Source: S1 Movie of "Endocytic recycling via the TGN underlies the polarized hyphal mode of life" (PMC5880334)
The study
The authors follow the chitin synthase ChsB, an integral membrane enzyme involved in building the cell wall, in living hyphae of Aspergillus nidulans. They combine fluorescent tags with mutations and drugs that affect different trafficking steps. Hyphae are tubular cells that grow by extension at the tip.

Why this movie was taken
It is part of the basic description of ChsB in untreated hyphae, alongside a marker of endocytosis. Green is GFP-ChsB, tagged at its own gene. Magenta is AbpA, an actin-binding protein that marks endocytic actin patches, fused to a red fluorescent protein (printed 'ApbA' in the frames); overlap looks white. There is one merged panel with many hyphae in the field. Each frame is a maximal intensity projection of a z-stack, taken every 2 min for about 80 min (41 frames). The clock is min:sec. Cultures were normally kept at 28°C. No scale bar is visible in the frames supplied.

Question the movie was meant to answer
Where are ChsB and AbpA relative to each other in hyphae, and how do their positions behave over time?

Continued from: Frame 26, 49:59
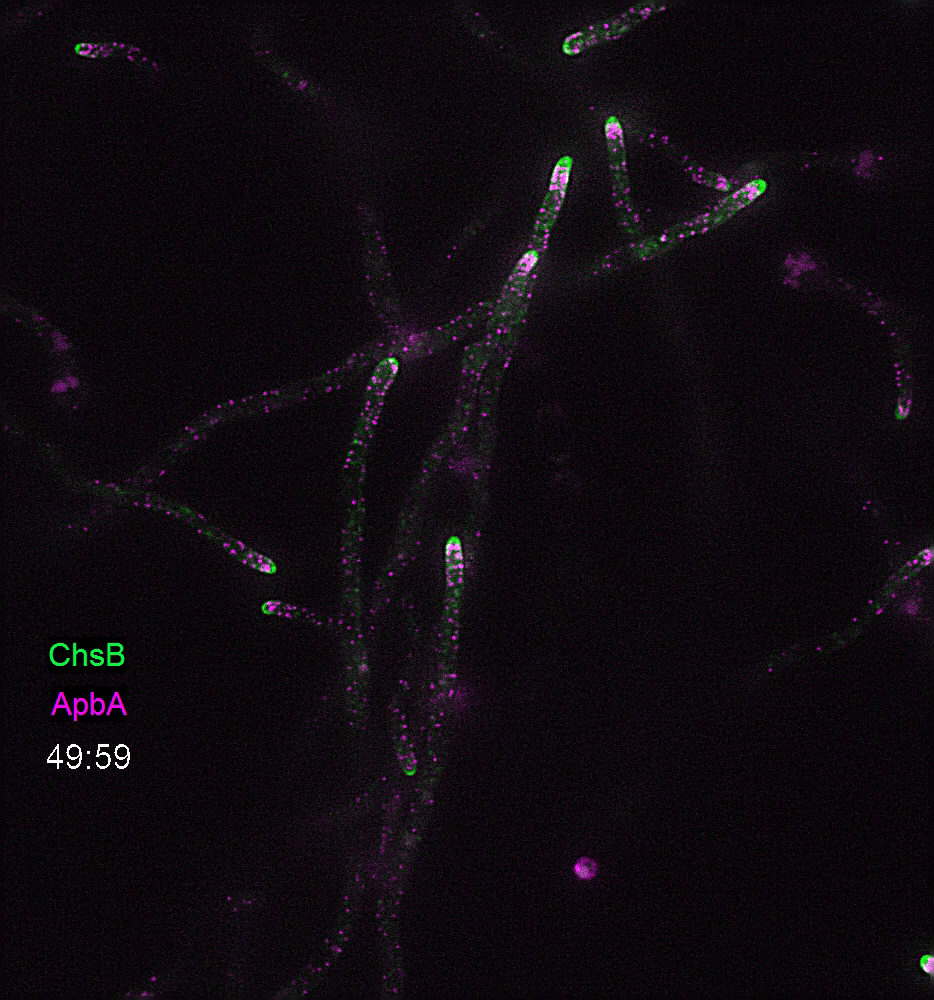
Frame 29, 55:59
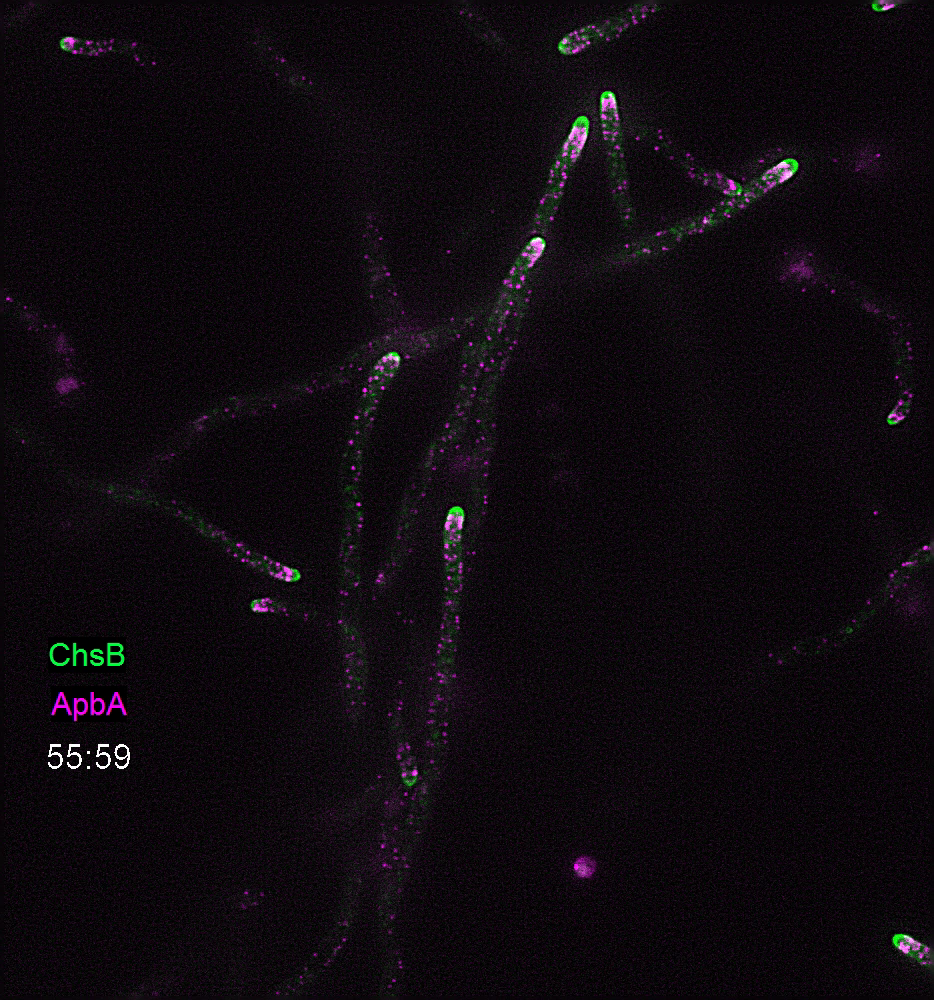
The hyphae mostly extend steadily with ChsB ahead of the AbpA collar, and one of them now steers. The tip of the curved hypha near the right edge bends to one side over several frames, adding little more than half a width. ChsB lies on the new side of the apex by 51:59, with AbpA patches on the other side and behind, before the bend becomes clear at 55:59. The growth site thus turns without broadening or losing its order, unlike the earlier arrest of the middle trio tip. In other fungi, the position of the vesicle cluster at the apex correlates with growth direction (PMC6613077); a shift of that kind is probably happening here, but individual vesicles are not visible.

The right-hand trio tip and the fast branch tip each gain about two widths with distinct caps, and the hypha that recently entered at the lower right does likewise. The middle trio tip creeps forward by nearly one width with a thin, fluctuating ChsB rim over dense AbpA, so compact uptake patches alone do not predict fast extension. The left trio tip and the top-edge hypha remain almost stopped, yet keep some apical ChsB.

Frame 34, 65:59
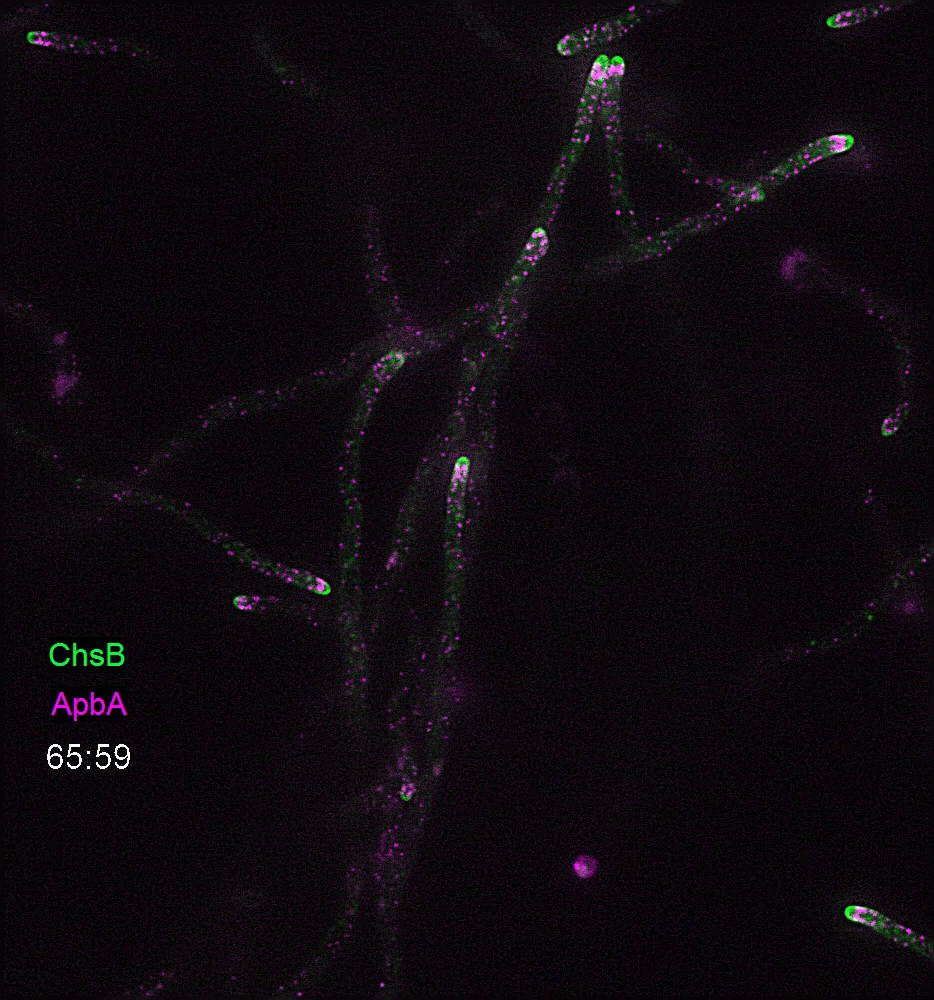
The fast hyphae keep ChsB at the apex with AbpA patches behind, even when two tips meet. The right-hand trio tip gains about three widths and draws level with a slower neighbouring tip, the hypha crossed earlier by the branch tip, which gains nearly two. They lie side by side by 65:59, each with its own cap and collar and no visible fusion. Close approach alone therefore need not disrupt polarity, which weakens contact as the explanation for the earlier stalls, although these two run nearly parallel rather than meeting head-on.

The middle trio tip now gains only about half a width in ten minutes. AbpA patches still line its ChsB-rimmed end at 65:59, though less crowded at the very apex than at 55:59. The left trio tip barely moves as its ChsB spreads around a broader apex, so delivery is probably less focused there.

The curved hypha, which steered earlier, adds little more than half a width in ten minutes with a thin ChsB rim. The fast branch tip and the lower-right hypha each gain about three widths, so slowing remains local to individual tips.

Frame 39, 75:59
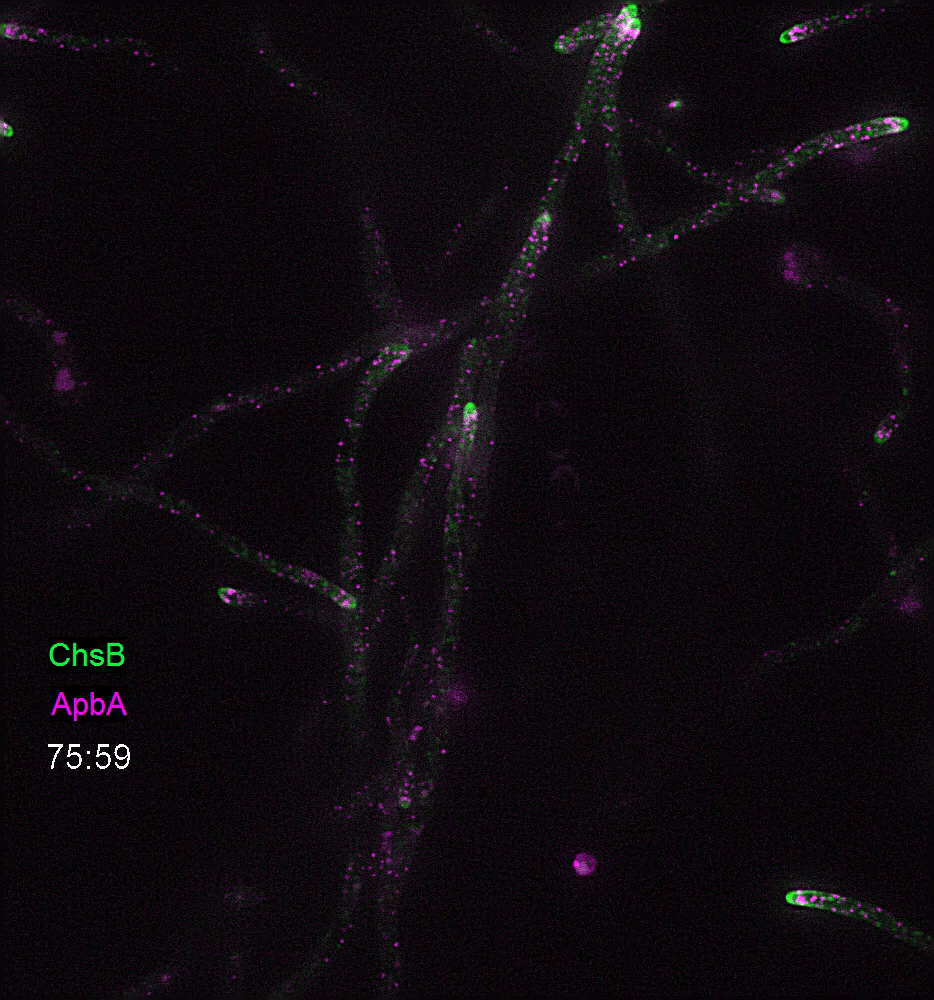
The faster hyphae keep extending through crowded space with ChsB ahead of the AbpA collar. The right-hand trio tip and its neighbour run on together and cross the nearly stopped top-edge hypha in projection; the pair's front gains about three widths, with apical ChsB still bright, though overlap blurs their separate collars. The slow tip at the flank of the fast branch hypha emerges on the other side, gaining about one width, while the branch tip adds three. The hypha from the left edge likewise reaches the older flank of the left trio hypha and carries on with apical ChsB in place. Crossing thus need not halt growth, but a projection cannot show whether the walls touch.

The middle trio tip advances nearly one width with a narrower apex. Its AbpA patches become sparser and more scattered along the tube instead of crowding the end, so its collar weakens while growth still creeps on. The left trio tip barely moves, its ChsB still spread around a broad end, consistent with poorly focused delivery.

Another ChsB-capped tip enters at the left edge.

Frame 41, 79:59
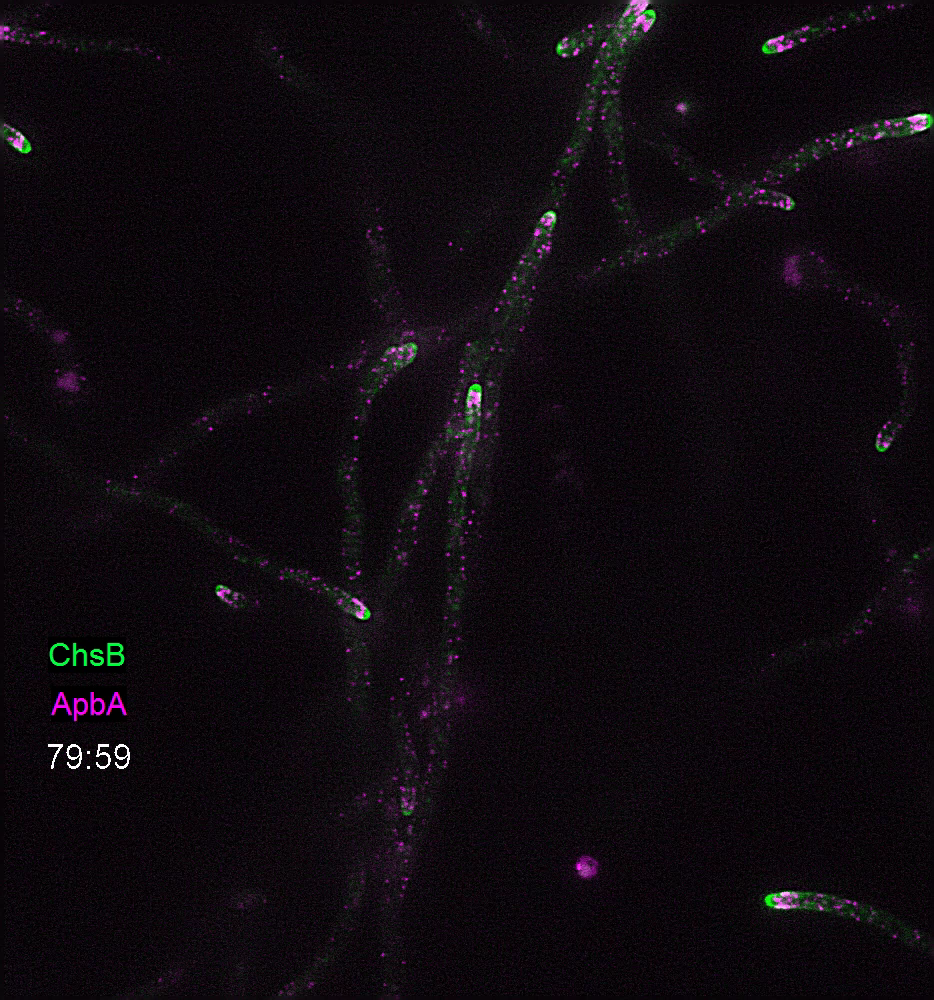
The hyphae end the movie as they began, keeping ChsB at the apex and AbpA patches just behind it while most tips keep extending. In these four minutes the fast branch tip reaches the edge of the field, gaining more than one width, and the lower-right hypha gains about one and a third. The lowest bright hypha, which barely advanced at the start and has since grown up through the central bundle, gains about one, with a strong cap ahead of dense AbpA. The tip that entered at the left edge also gains a little over one. The middle and left trio tips and the curved hypha gain half a width or less, yet ChsB still lines their ends.

Several separate tips blur at 77:59 and regain sharp ChsB rims together at 79:59. This supports a focal cause for such brief losses, and the left trio tip's broad ChsB may be partly focal too.

Across 80 minutes, ChsB and AbpA therefore hold a steady order on constantly renewed membrane. Delivery at the apex with endocytic retrieval behind it would explain this, but the movie does not trace recycled ChsB; blocking endocytosis or photobleaching the cap would test it.

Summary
*A. nidulans* hyphae extend at the apex while keeping ChsB ahead of a zone of AbpA endocytic patches. In most bright tips at 00:00, ChsB caps the dome and AbpA forms a collar just behind it. As tips advance, both move with them. By 11:59 the fastest caps sit over entirely new surface, and no bright ChsB is left on the older flanks. Delivery at the front and retrieval behind would explain this.

Speed is set tip by tip. The right-hand trio tip gains roughly 26 widths in 76 minutes, while the left one slows sharply after about 32 minutes. The lowest bright hypha speeds up from about 0.4 to 1.4 widths per six minutes by 23:59. The middle trio hypha loses its cap by 13:59, stalls, swells by 23:59, then regrows from one corner by 31:59, later only creeping. The fast branch tip pauses around 27:59–29:59 after crossing another hypha, with AbpA close to its apex, then recovers. Another hypha steers around 50–56 minutes without losing its order. Between 55:59 and 65:59 two tips draw side by side without visible fusion. Fast tips keep cap and collar to 79:59.

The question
ChsB lies at the extreme apex and AbpA patches lie mainly just behind it, with overlap where they meet. In the fast tips the ChsB peak leads the AbpA peak by about half a hyphal width in nearly every frame. This order travels with growing tips, as 00:00, 17:59, 37:59, 55:59 and 79:59 show. It is weaker in slow or stalled tips, where AbpA patches scatter or approach the apex and ChsB becomes a thin rim, most clearly between 13:59 and 25:59. The movie answers the question of position and persistence clearly. The overlap is only partly answered, because projections superimpose depth and focus shifts dim most caps at once, as at 35:59 and 45:59. The cap probably combines tip membrane with the vesicle cluster beneath it, since other work finds ChsB in both (PMC10163080). Recycling of ChsB is supported elsewhere (PMC10163080), but this movie does not show that endocytosis maintains the cap, or that retrieved ChsB returns to it.

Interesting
First, the middle trio hypha rebuilt its tip off-axis, and ChsB focused at the corner by 23:59–25:59, before a compact AbpA collar appeared by 27:59. Delivery may choose the site and uptake organize afterwards. I am confident of the reset but not of the order, seen once at two-minute sampling. Faster imaging with polarisome and vesicle markers would test it.

Second, faster tips tend to have stronger caps and denser collars, and AbpA closes on the apex when a tip pauses, yet nearly stopped tips retain some ChsB. Uptake may be tuned to delivery, while little ChsB suffices to mark an apex. Confidence is moderate, since brightness also depends on depth and the dense-collared middle tip crept. Measuring speed, cap and collar across many tips at fixed focus would test it.

Third, faint ChsB grains persist behind the collar and coincide only weakly with AbpA patches. They could be Golgi, endosomes, vesicles or a recycling pool, or partly background fluorescence. Confidence in their identity is low. Untagged controls, organelle markers and photoconversion of apical ChsB would distinguish these.

